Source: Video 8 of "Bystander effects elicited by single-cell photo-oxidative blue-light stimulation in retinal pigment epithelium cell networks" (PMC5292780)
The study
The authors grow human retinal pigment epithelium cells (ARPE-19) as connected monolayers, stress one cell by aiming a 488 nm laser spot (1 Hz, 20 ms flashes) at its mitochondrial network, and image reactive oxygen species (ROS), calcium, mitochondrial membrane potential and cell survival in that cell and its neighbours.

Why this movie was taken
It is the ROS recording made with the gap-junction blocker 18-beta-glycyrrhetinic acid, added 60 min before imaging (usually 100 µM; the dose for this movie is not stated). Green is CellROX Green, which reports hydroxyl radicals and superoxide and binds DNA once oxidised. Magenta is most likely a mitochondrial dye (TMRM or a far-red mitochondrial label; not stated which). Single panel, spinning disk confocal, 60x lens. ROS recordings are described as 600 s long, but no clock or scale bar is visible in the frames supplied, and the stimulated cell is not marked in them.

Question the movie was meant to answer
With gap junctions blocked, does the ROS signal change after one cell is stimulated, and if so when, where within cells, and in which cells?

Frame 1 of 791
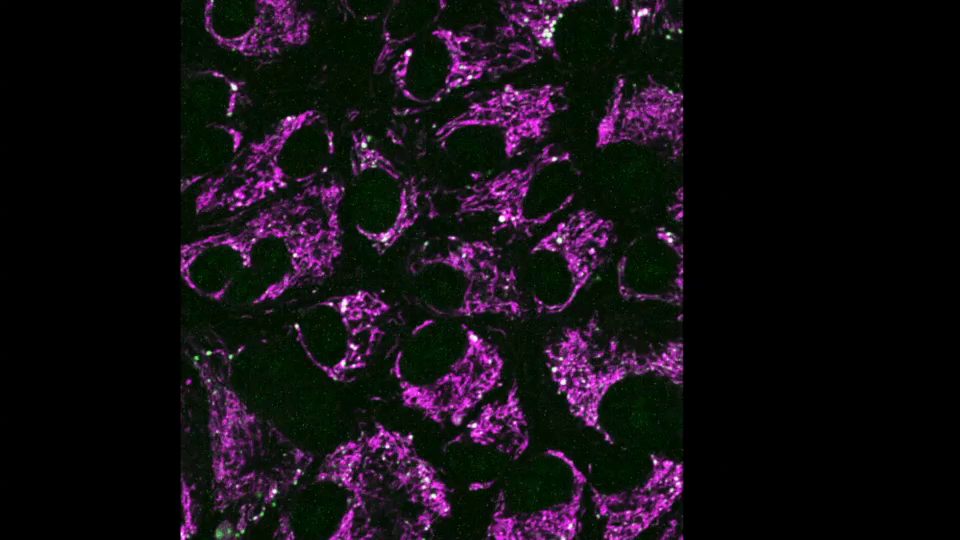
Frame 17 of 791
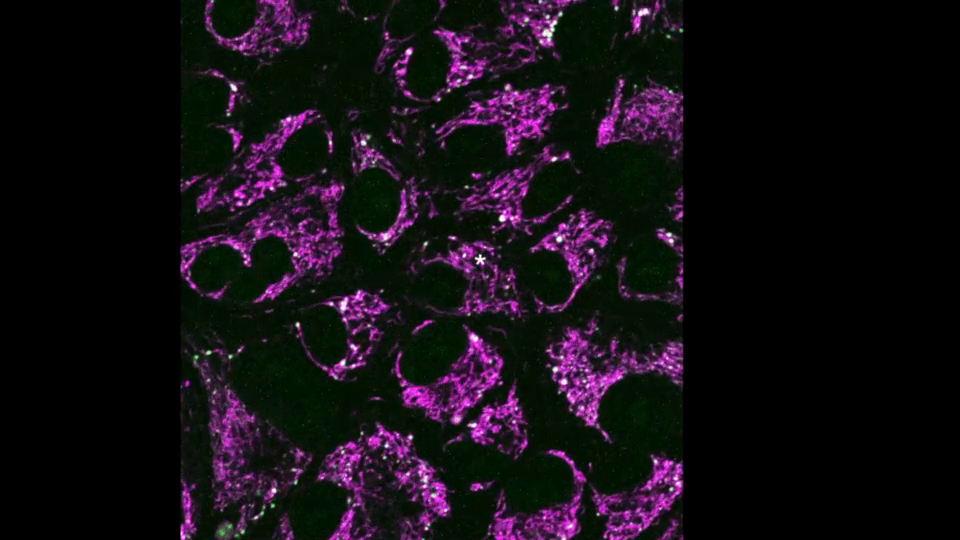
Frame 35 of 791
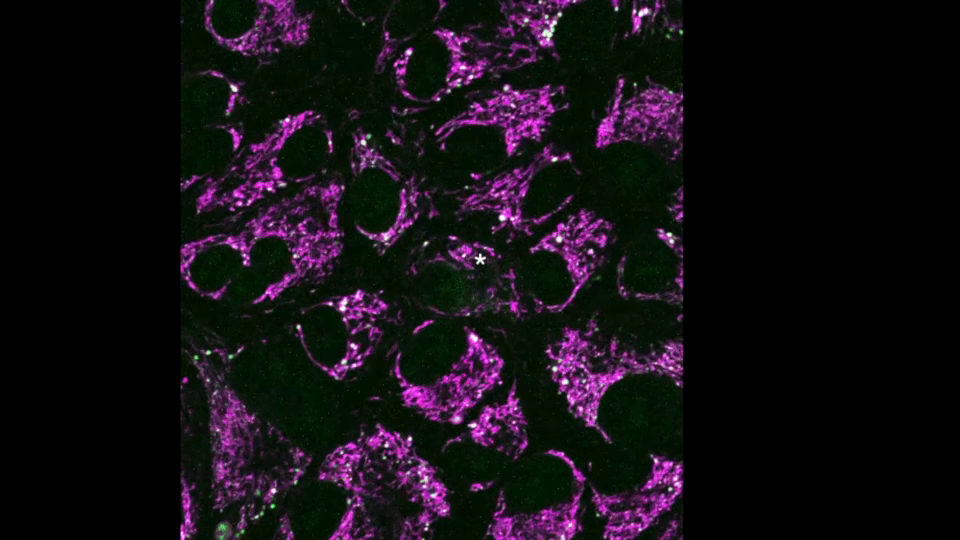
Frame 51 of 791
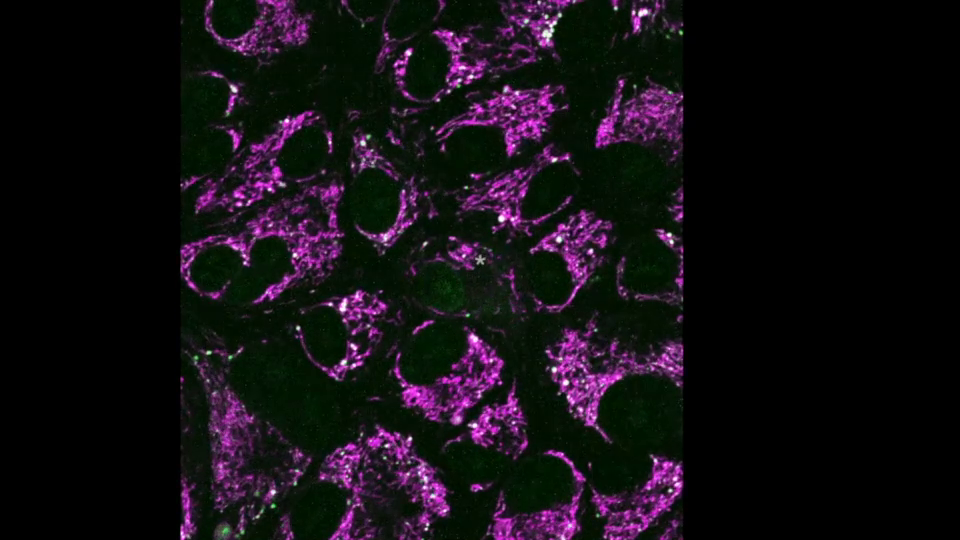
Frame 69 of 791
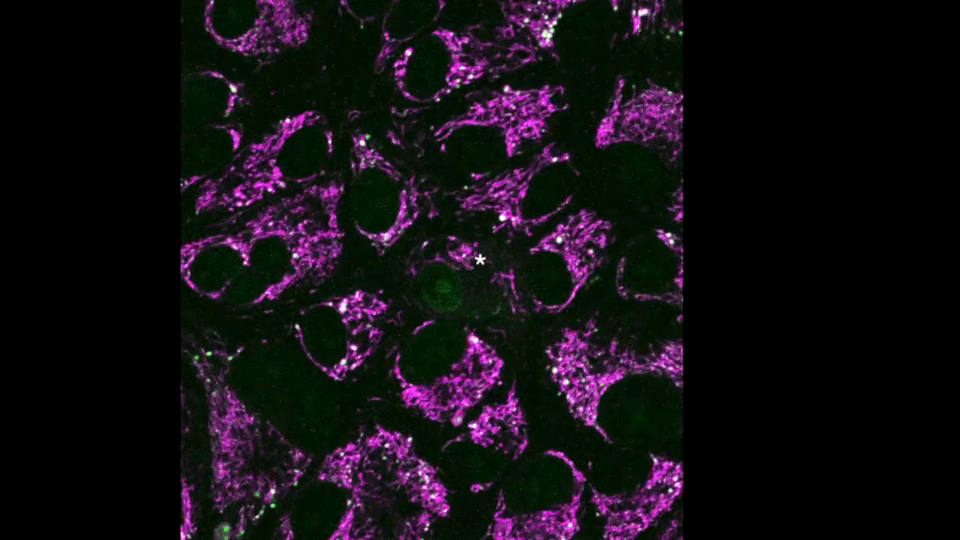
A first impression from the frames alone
Apposed mitochondria fail one after the other across the cell border while gap junctions should be blocked. The target's strand on the shared border loses its dye at about frame 60 (an abrupt end in the kymograph). The neighbour's strand opposite it is still filled at frame 68 and empty at frame 91. CellROX flares at that nuclear edge at about frame 80, and the strand later refills. The rest of the neighbour's network stays filled. The order and position suggest a short-range signal released by collapsing mitochondria, such as hydrogen peroxide, ATP or potassium acting across the intercellular gap. Incompletely blocked junctions or scattered laser light would also fit. This is one pair of strands, so coincidence is possible.

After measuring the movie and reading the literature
Flickering mitochondria light up the nearest nuclear edge
After one cell is hit with a laser, mitochondria in nearby cells briefly lose their dye and refill, and in 5 of 6 such failures examined beside a nucleus the nuclear edge next to them turned green; these failures also occur away from the border, so they do not show a signal jumping between facing mitochondria.

No unstimulated CellROX recording, uncoupler control or test of the junction block was available, so what drives these events is untested.

The sequence the first reader saw is real, in one pair. The target's strand along the shared border empties between frames 51 and 61 and never refills. The neighbour's strand facing it empties mainly between frames 69 and 79, stays empty until about frame 113 and refills in place. The rest of that neighbour's network stays filled. CellROX rises first under the empty strand, from 28 to 38, while the nuclear centre hardly changes, and the gain fades across the nucleus.

Facing mitochondria do not prove special. In the same movie a lobe of a cell two rows below collapses near frame 317 and refills, and a sub-network on the far side of the upper-left cell's nucleus does so near frame 659. In Video 7 the right-hand neighbour collapses at frames 41-53 while the target's own network is still full, so the target-first order is absent in the one other movie that could test it. There the far-side network and, by eye, the facing strand go together, so Video 7 does not show a far side failing first. A diffuse stress signal or light-induced flicker serves as well as a signal crossing the border.

A different regularity repeats. In 5 of 6 failures examined beside a nucleus, in 4 cells of 2 movies, green appeared at the nuclear edge nearest the failed mitochondria. The exception is the second, partial dip of the original strand. These cases were noticed by eye, not sampled blind. Four other reversible losses had no nuclear test. Larger collapses also release a magenta haze. I infer that depolarised mitochondria let go of oxidised CellROX, which binds the closest DNA; a local ROS burst would look the same. Against a general role, only 8 of 38 usable green steps listed had a large magenta drop beside them, so most nuclear brightening has another source.

The source paper notes that CellROX shifts from cytosol to nucleus and treats it as ROS. Its Fig. 2 has no mitochondrial channel, and Fig. 4b gives nearly flat per-cell traces with the blocker, where a single strand would be averaged away. Reversible light-induced flicker with dye efflux is published in myotubes. What is left as new is the link to the nearest nuclear edge, for which few searches found no earlier report.

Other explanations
Upstream-cause figures are rough and overlap.
1) Short-range signal from the target's collapsing border mitochondria to the facing strand (reader's reading): about 15%. For: earliest neighbour event found here, facing, 18 frames after the target strand, 1 pair. Against: 2 other cells flicker later at places not facing the target. In Video 7 the neighbour collapses at frames 41-53 (far side 57 to 44) while the target's own network is still full (64-75), so the order is wrong there. Correction: Video 7 does not show that the far side failed first. My 'near' box (33 to 37) lay mostly in cytoplasm below the nucleus, and by eye in a check the strand on the target-facing side of that nucleus also goes at frame 43, together with the far side.
2) Diffuse extracellular ROS or another mediator acting on the neighbour, weakest mitochondria first: about 50%. Fits onset after stimulation; no control tests it.
3) Imaging light on dye-loaded mitochondria, independent of the target: about 25%. Known elsewhere. The source states imaging alone did not change CRG or TMRM; not shown for this assay.
4) Scattered stimulation light: about 10%; one strand failing while its cell's other mitochondria survive argues against it.
5) Leaky gap junctions: about 10%; untested here.
6) Strand moving out of focus: under 5%; it refills at the same position with a synchronous green step.

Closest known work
Nearest paper opened: PMC4244163 (passages): light-induced reversible TMRM flicker in domains of myotubes, with dye efflux and re-uptake. Same organelle behaviour; no CellROX, no stimulated neighbour. PMC5292780 (source, opened): same movies; reports the cytosol-to-nucleus CRG shift and neighbour depolarisation per cell. What is left as new: the link in place and time between one local mitochondrial failure and green at the nearest nuclear edge, 5 of 6 events. PMC10627182 (passages): MitoView 633, one of the source's dyes, follows membrane potential and falls with uncoupler like TMRM; no nuclear-edge or neighbour result in the passages. Abstract openings only: PMC2813265 (model of ROS-induced ROS release within a mitochondrial network) and PMC6278870 (MitoNeoD, superoxide probe modified to prevent DNA intercalation). Searches 28, 33, 34 and 38 returned no paper on CellROX Green moving from flickering mitochondria to the nucleus.

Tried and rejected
Dye-loss detector on the main movie: 101 hits, mostly text-overlay artefacts; nine others checked by eye. It could not see events before frame 33. The same detector on Video 7 gave 0 hits although a collapse is plain to the eye, so that null does not count; region traces were used, and the 'near' trace among them is rejected because its box missed the facing strand. Green-step detector: 97 hits, 45 printed; 8 of 38 outside the text zone had a large magenta drop nearby, so no field-wide correlation is claimed. First frame-difference run failed for memory; the rerun found no duplicate frames at the sampled interval.

